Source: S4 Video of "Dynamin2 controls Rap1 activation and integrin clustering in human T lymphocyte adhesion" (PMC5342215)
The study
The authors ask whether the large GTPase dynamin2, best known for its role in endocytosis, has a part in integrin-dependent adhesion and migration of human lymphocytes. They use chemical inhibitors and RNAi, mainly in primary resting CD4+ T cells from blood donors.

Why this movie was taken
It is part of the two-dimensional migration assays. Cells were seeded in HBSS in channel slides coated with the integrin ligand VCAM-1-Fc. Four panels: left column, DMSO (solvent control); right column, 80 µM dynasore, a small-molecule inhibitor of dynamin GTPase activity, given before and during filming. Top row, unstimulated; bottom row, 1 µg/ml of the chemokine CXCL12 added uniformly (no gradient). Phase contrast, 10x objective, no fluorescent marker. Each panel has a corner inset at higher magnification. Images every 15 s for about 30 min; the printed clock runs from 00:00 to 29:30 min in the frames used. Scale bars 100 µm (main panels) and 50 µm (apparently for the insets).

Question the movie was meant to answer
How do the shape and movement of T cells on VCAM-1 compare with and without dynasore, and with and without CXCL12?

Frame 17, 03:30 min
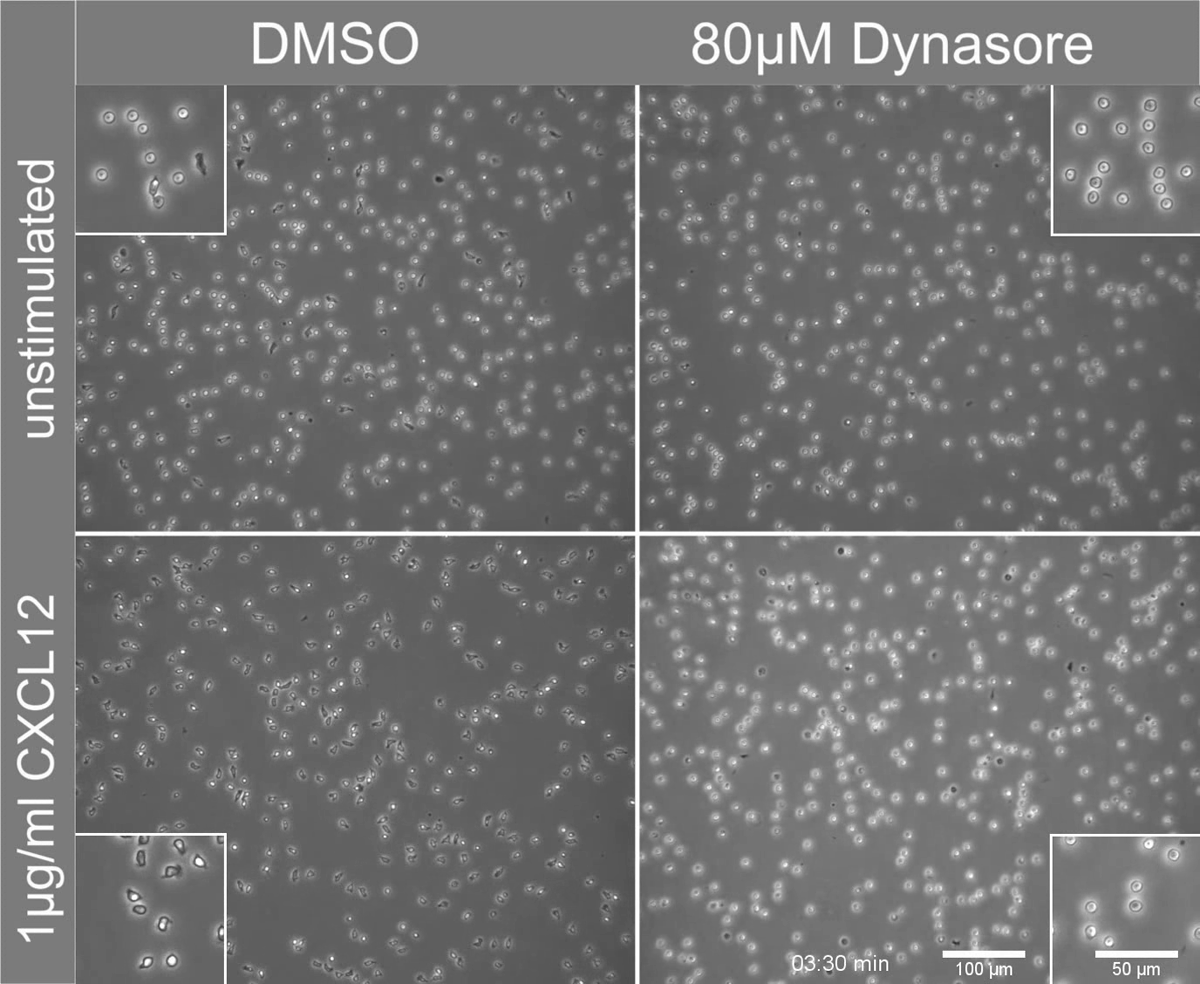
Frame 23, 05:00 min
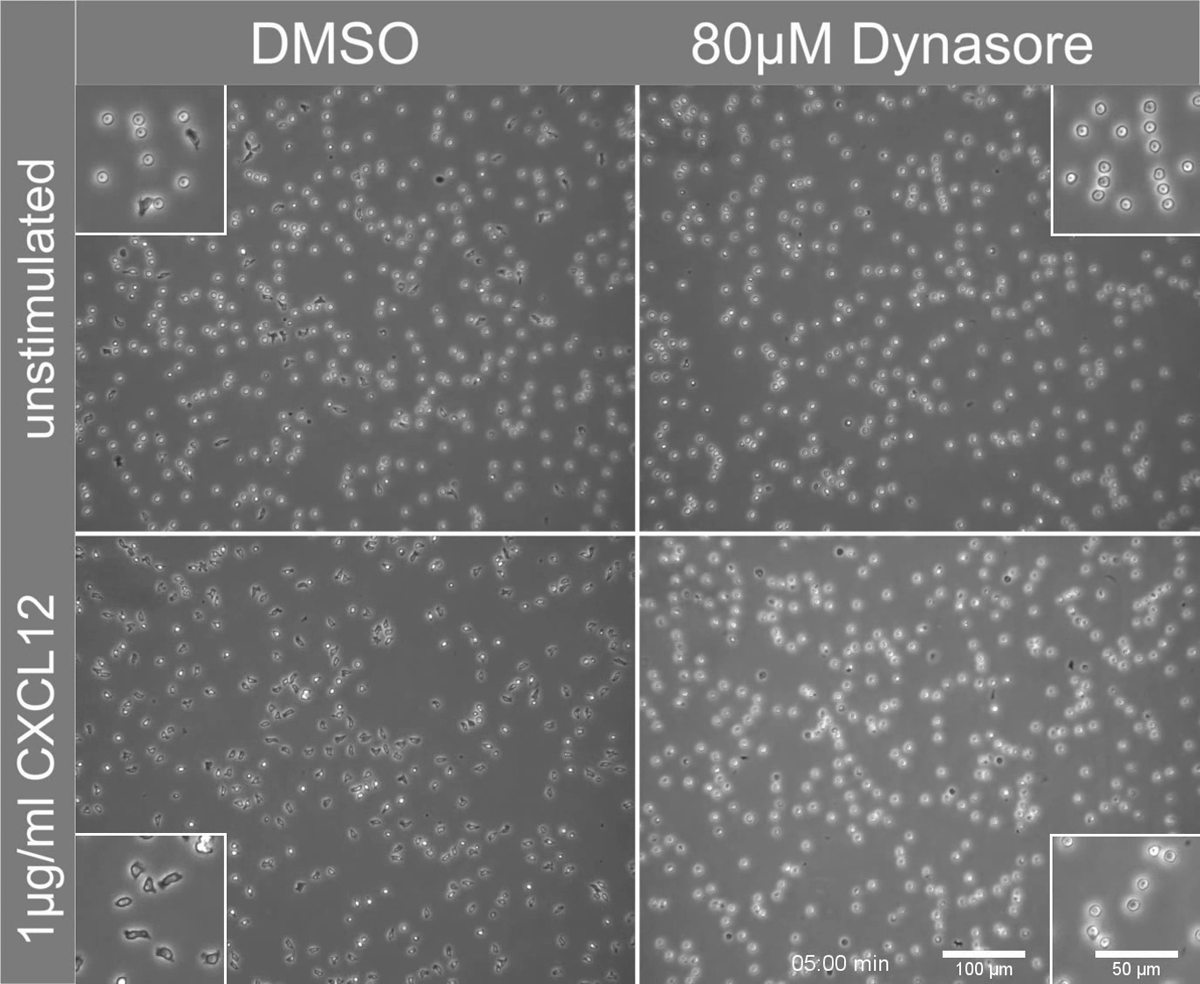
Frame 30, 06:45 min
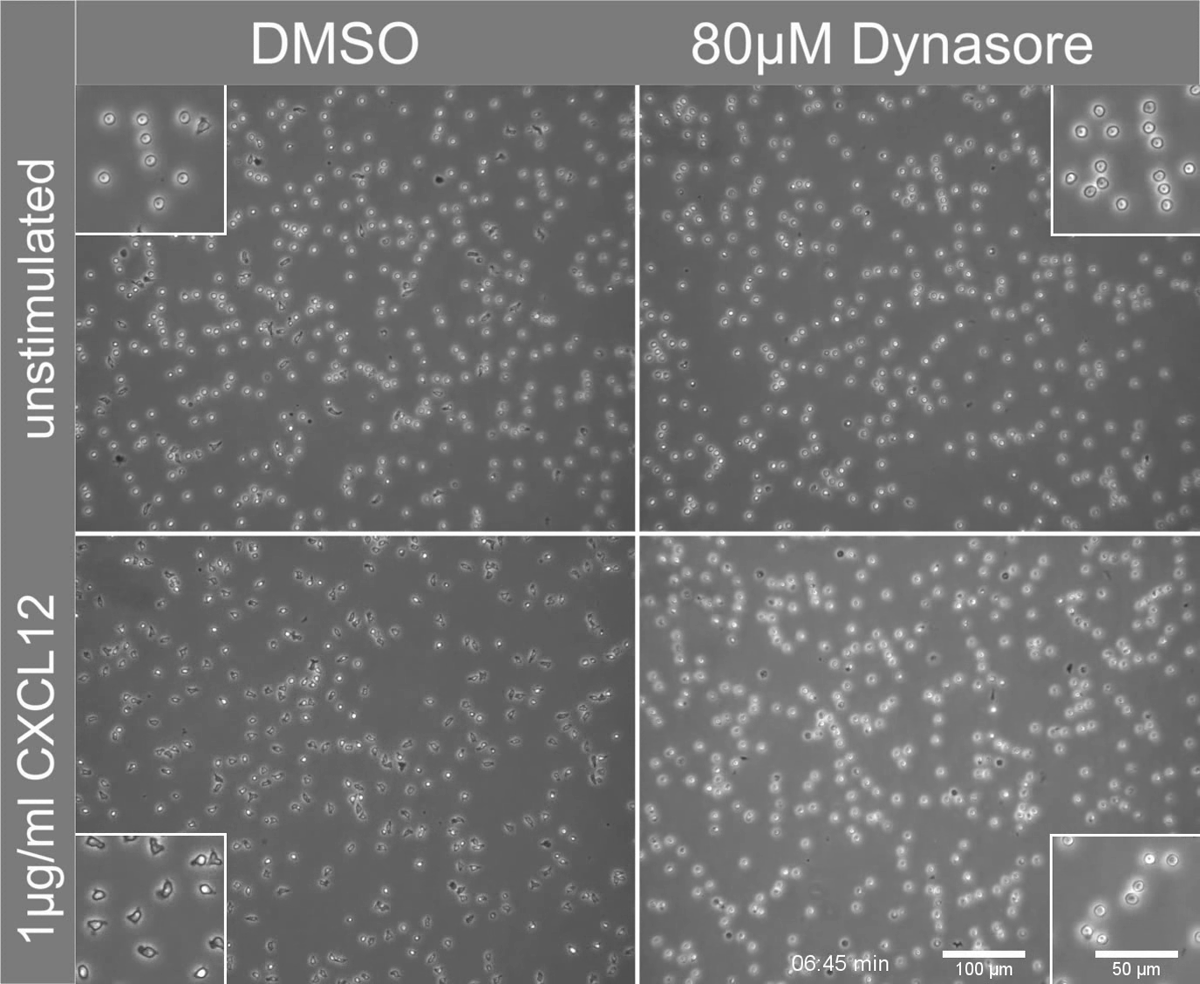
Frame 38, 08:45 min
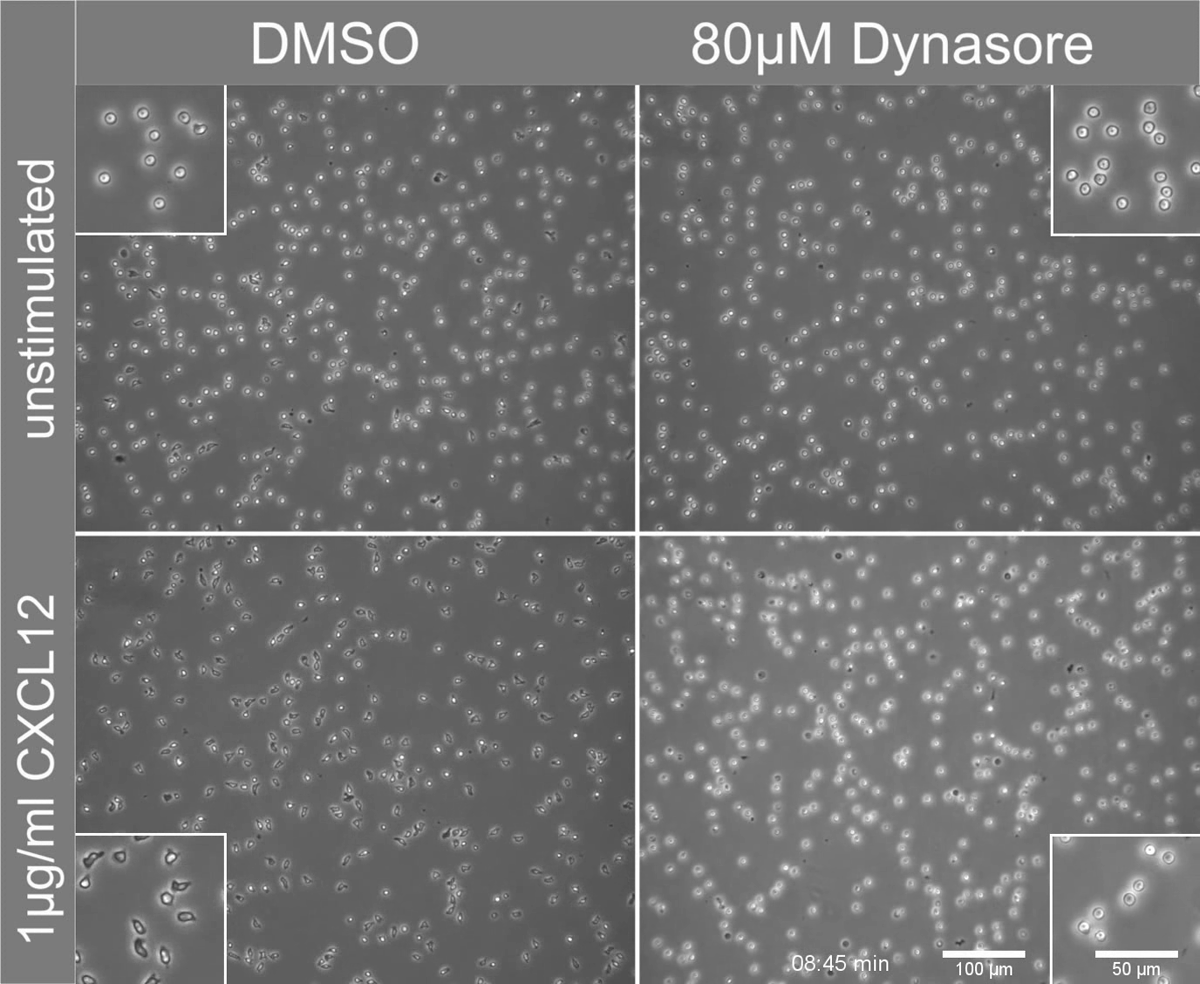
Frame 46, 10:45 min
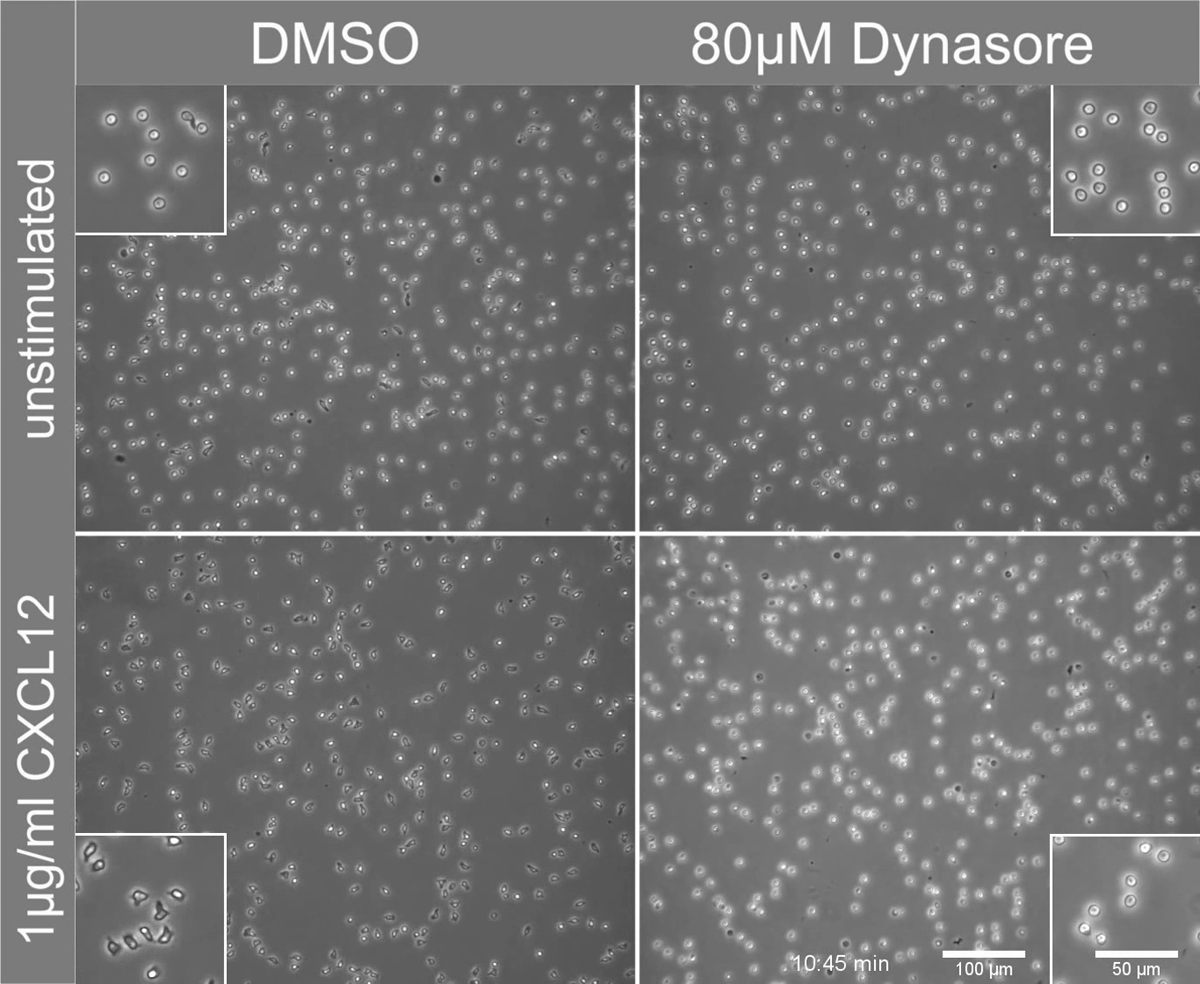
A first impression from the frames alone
Two adjacent cells on the same ligand swap between rest and crawling. Seen: one cell rounds up by 02:45, stays round for more than seven minutes, spreads from about 10:15 and then crawls about 23 µm, while its partner, a recent crawler, becomes and stays round. Inference: spontaneous motility on VCAM-1 looks like a reversible two-state behaviour, so a snapshot of 'responders' counts occupancy of a state rather than a fixed subset. The near-coincident exchange could be chance or contact influence; one pair cannot decide.

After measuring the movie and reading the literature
Some resting T cells start and stop crawling
With no chemokine added, a few human T cells on an adhesive surface change within minutes between a still round ball and a crawling shape, but most do not change in half an hour and nothing shows that neighbours trigger one another.

The tests that would settle the wider claim cannot be run here: 30 minutes is too short to say whether all resting T cells switch rarely or a minority switches often, and no cell-type or signalling reporter was filmed. The memory test was not significant, and the contact test could not be freed of tracking swaps.

What is seen is simpler. On VCAM-1 without chemokine, most resting CD4+ T cells are round balls and a minority crawl. In the inset, one cell rounds by 02:45, stays within 3 µm for more than seven minutes, spreads at about 10:15 and moves 25 µm by frame 53. Its neighbour crawls in, rounds at about 09:00 and then stays put to the end. Both remain separate bodies throughout the critical frames.

The pair is not unique. Requiring five minutes of roundness and no crawler close by, I found nine onsets in 4879.5 cell-minutes on VCAM-1, of which five are clean by eye, and twelve in 3605 on ICAM-1, of which nine are clean. Six cells, four on VCAM-1 counting the inset cell, were seen switching both ways. In the four dynasore panels none of four flagged events is a real onset. A looser count had flagged twelve under dynasore plus CXCL12; all proved to be blurred cells or specks. This is one field per condition, judged unblinded, so dynasore sensitivity is supported, not proven.

Several measurements cut against the first reader's wider view. Of 310 long tracks, 231 never left the round state; clean onsets amount to about 3% of round cells per half hour. Recent crawlers seemed to restart eight times faster, but not significantly under strict rules. Onsets near crawlers seemed four times as common, but many were the tracker jumping to a crawler that touched a round cell. Isolated cells start alone, so contact is not required; chance is the simplest account of the pair's timing. Since few unstimulated cells stay attached in the paper's adhesion assay (Fig 1), the round state may simply be weak attachment.

The paper plots the mixture of still and moving cells in S3 Fig as whole-track averages; I found no analysis of switching in the passages read. Spontaneous, contact-independent pausing of activated human T cells is published (PMC5747518). What is left is a modest variant: resting cells, on VCAM-1 and ICAM-1, rounding for minutes. The cause is untested.

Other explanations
1) A competent minority that pauses among otherwise inert or loosely settled cells. For: 231 of 310 tracks always round; Fig 1A-C shows that only about 200-350 unstimulated cells per mm2 stay attached to VCAM-1, so the round state may simply be weak attachment. A lax count gave 15 restarts in 453 versus 19 first starts in 4774 cell-min. Against: that excess came partly from brief round-ups and swaps; strict version 1 in 171.5 versus 8 in 4708 (P 0.25) on VCAM-1 and 1 in 109.75 versus 11 in 3495.5 (P 0.29) on ICAM-1, and by eye both restarts are unconvincing (#136 crowded, #227 already polarised). Exposure is too short to exclude it. About 55%, undecided.
2) Contact-triggered exchange. For: raw onsets near a crawler 21 in 1160 versus 25 in 5750 cell-min (VCAM-1), 11 in 481 versus 18 in 3801 (ICAM-1); A started after some 5 min beside B. Against: many near events are the tracker jumping from a round cell to the crawler touching it (ICAM-1 #60, #154, #161, #244, #264, #299, #308); isolated cells start alone (#388, #12, #35). A swap-free contact rate was not obtained. About 10%.
3) Identity swap in the pair: both cells resolved in each frame. About 3%.
4) Focus or display artefact: outline and position change, not only contrast; no repeated frames after 3. About 2%.

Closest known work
Nearest, opened: PMC5747518. Human T cells on ICAM-1 pause spontaneously without contact or antigen, linked to Orai1 calcium signals; it also cites 'stop-and-go' basal motility. Same: cell-intrinsic stopping and restarting. Different: activated cells, partly confined, pauses within migration. Left as new: resting cells, VCAM-1, rounding for minutes, with counts of onset, and none clean under dynasore.
Opened, passages only: PMC5895587, variable motility of single B cells on matrix, no round/crawl dwell times in what I read; PMC12209751, migrated versus non-migrated human T cells treated as subsets.
Abstract only: PMC10110959, dendritic cells change between migration modes; PMC5786322, motility-state transitions as a method.

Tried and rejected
Face-value counts: 48 VCAM-1 candidates include swaps, debris and blurred cells; the same rule flags 21 tracks under unstimulated dynasore and 31 under dynasore plus CXCL12. No convincing crawl among the 21; the 31 were not all inspected. The looser isolated-onset count also gave 12 onsets under dynasore plus CXCL12 (9 first, 1 post, 2 other), a result against the drug effect until viewed: all 12 are blurred, dark-centred or speck-bearing cells that do not spread.
Apparent 4-5-fold contact effect: contaminated by swaps.
Apparent 8-fold restart advantage: not significant when strict.
My first quoted rate, 0.0017 per min, counted doubtful onsets; viewing them lowers it to 0.0010.
Automatic inset segmentation merged A with B at frame 27, so A's displacement uses hand-placed windows. DMSO plus CXCL12 panels not used for rates.

